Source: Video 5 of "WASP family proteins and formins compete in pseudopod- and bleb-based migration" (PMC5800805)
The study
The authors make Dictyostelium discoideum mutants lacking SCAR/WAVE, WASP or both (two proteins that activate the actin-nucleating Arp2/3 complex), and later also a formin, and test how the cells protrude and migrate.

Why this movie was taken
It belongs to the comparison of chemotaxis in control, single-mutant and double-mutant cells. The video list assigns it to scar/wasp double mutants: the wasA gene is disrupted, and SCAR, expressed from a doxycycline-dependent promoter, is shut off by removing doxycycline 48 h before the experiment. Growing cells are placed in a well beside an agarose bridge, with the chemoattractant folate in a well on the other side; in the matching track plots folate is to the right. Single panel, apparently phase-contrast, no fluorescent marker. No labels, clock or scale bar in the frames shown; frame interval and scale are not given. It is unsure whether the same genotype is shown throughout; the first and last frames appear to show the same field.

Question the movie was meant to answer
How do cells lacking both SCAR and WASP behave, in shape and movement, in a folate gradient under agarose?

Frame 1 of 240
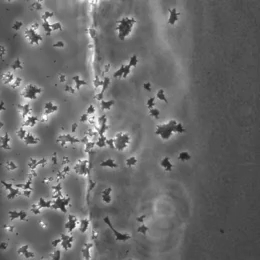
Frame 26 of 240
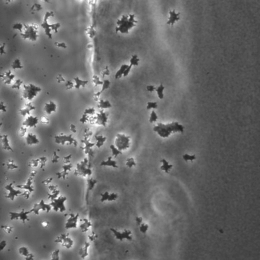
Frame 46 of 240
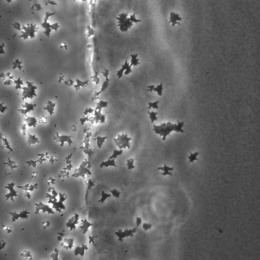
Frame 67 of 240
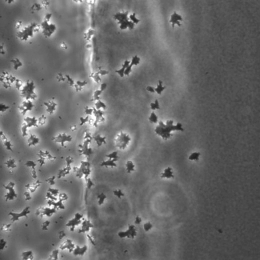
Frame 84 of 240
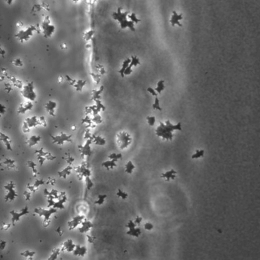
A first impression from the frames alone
The travelling cells are all small, so motility loss may depend on cell size. Seen: the clearest travellers (foremost cell, the one working around the large body, smooth little cell, folate-side split product) are all small, and all end nearer folate. The large rounded cell and the many-lobed body mostly remodel in place. Other small cells stall or go sideways, so size is not sufficient. Inference: many spikes around a long perimeter may cancel, whereas a small perimeter lets one or two protrusions dominate by chance. Multinucleation after failed division could therefore worsen the apparent migration defect independently of the missing front. Pooling sizes might also hide a weak folate bias in small cells.

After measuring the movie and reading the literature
Small mutant cells may edge further toward folate
In one movie of amoebae lacking both SCAR and WASP the named small travellers are real, but when every trackable body is counted the link between size and progress toward folate is weak and not significant (19 bodies, p 0.09), and speed and persistence show no clear link to size.

What is missing comes first: there is no second double-mutant movie, no nuclear label, no size-matched single mutant, and the spikes are too small to count. The cause that the first reader proposed, failed division giving large cells whose many spikes cancel, is therefore untested. And the relation it should explain does not reach significance when each body is counted once.

Dictyostelium lacking SCAR and WASP cannot put Arp2/3 at the edge and grow formin-tipped spikes instead. In Video 5 the specimen drifts about 8 px away from folate in an hour, about a third of the best cells' corrected progress, so I subtracted it. The named small travellers are then real: three gain 22-25 px toward folate, though one moves mainly sideways. The largest body gains 1.5 px, and another large one moves 17 px sideways. But other small cells move 23-24 px with little or no gain, the haloed rounded body gains 14 px, and a large clump gains 28 px.

Across 24 track segments, folate progress fell with projected area (rho -0.44, p 0.03). After joining segments of the same body, 19 bodies give -0.40, p 0.086. Seven of 14 small and two of 5 large bodies are above the median, and 3-min windows give p 0.16. Displacement, speed and persistence show no significant relation in any of the full-sample tests. In favour, area in a track's first window correlates with later folate progress (-0.75, p 0.003, 13 tracks), a post hoc test. Video 4 control and wasA- cells show no significant size relation.

Two large single bodies carry the visual impression. A third lobed body is three linked pieces, and one of the large two sheds a cell, so attachment is as plausible as size. Multinucleation is shown in the paper for wasA- cells in suspension, whereas on a surface they grow normally.

The suspected hidden folate bias is real, seen in 16 of 19 bodies, but is not new: the paper reports that the remaining movement is steered and plots a positive forward migration index. Fig. 8 shows a spiky scar/wasp cell under agarose but no size analysis. The nearest paper on size, giant wild-type-like Dictyostelium that still chemotax (PMC12824319), shows that size alone need not stop a cell.

Verdict: mostly common weak steering plus selective attention. A mutant-specific size effect remains possible at about 12-15%.

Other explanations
1. Real size effect on folate progress in the double mutant, about 15%. For: checks, and the n 13 test in a check. Against: not significant once segments are joined (p 0.086) or in 3-min windows (p 0.16), groups equal, one field, only two really large single bodies.
2. Clumping or attachment holds bodies back, about 15%. For: the lobed body is three linked pieces, the upper large body sheds a cell. Against: clump 9 gains most folate-ward ground of all full-movie tracks.
3. Multinucleation after failed division drives the motility defect, about 5%. For: wasA- multinucleate in suspension. Against: wasA- grow normally on a substrate, the double mutant stops growing 48-60 h after DOX removal, and most trackable bodies are small (14 of 19) yet slow. Nuclei unseen; untested.
Stage drift as cause of the size trend: not supported; uncorrected rho -0.35, p 0.14, is similar. Projected area as a shape rather than size measure: not excluded. Cancellation of many spikes around a long perimeter: not measured, too poorly resolved.

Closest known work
PMC5800805 (source, opened): same cells, residual steering and wasA- multinucleation reported separately. What is left as new is only an unproven area dependence of folate progress in the double mutant.
PMC12824319 (opened, passages; nearest on size): giant multinucleate Dictyostelium chemotax to cAMP broadly like controls. Same organism and size question; differs in intact SCAR/WASP and attractant.
PMC7882613 (opened, passages): Arp3-depleted fibroblasts enlarge and lose directionality with little speed change; no per-cell size-migration relation in the passages read.
PMC7349700, PMC9016623, PMC6926487: not opened, search abstracts only; multinucleate division, and WASP polarity.

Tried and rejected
Needed tests that could not be run: size-matched scar- and scar/wasp cells, nuclear counts, spike counts per perimeter, and a second double-mutant movie. Tests that came out against the claim: joined bodies, 3-min windows, small/large counts, speed and persistence, group comparison, Video 4. Whole-frame registration misjudged the drift and was replaced by specks. First tracking script gave no output. Open-well specks mostly mis-tracked. Segment joining was by my own judgement of positions and frames; a few joined bodies still derive from one another by splitting (for example 10 and 40, 2 and 85), so even 19 is an optimistic count. Seven searches (19, 20, 23, 24, 25, 32, 36) found no such size test; that is not proof of absence.

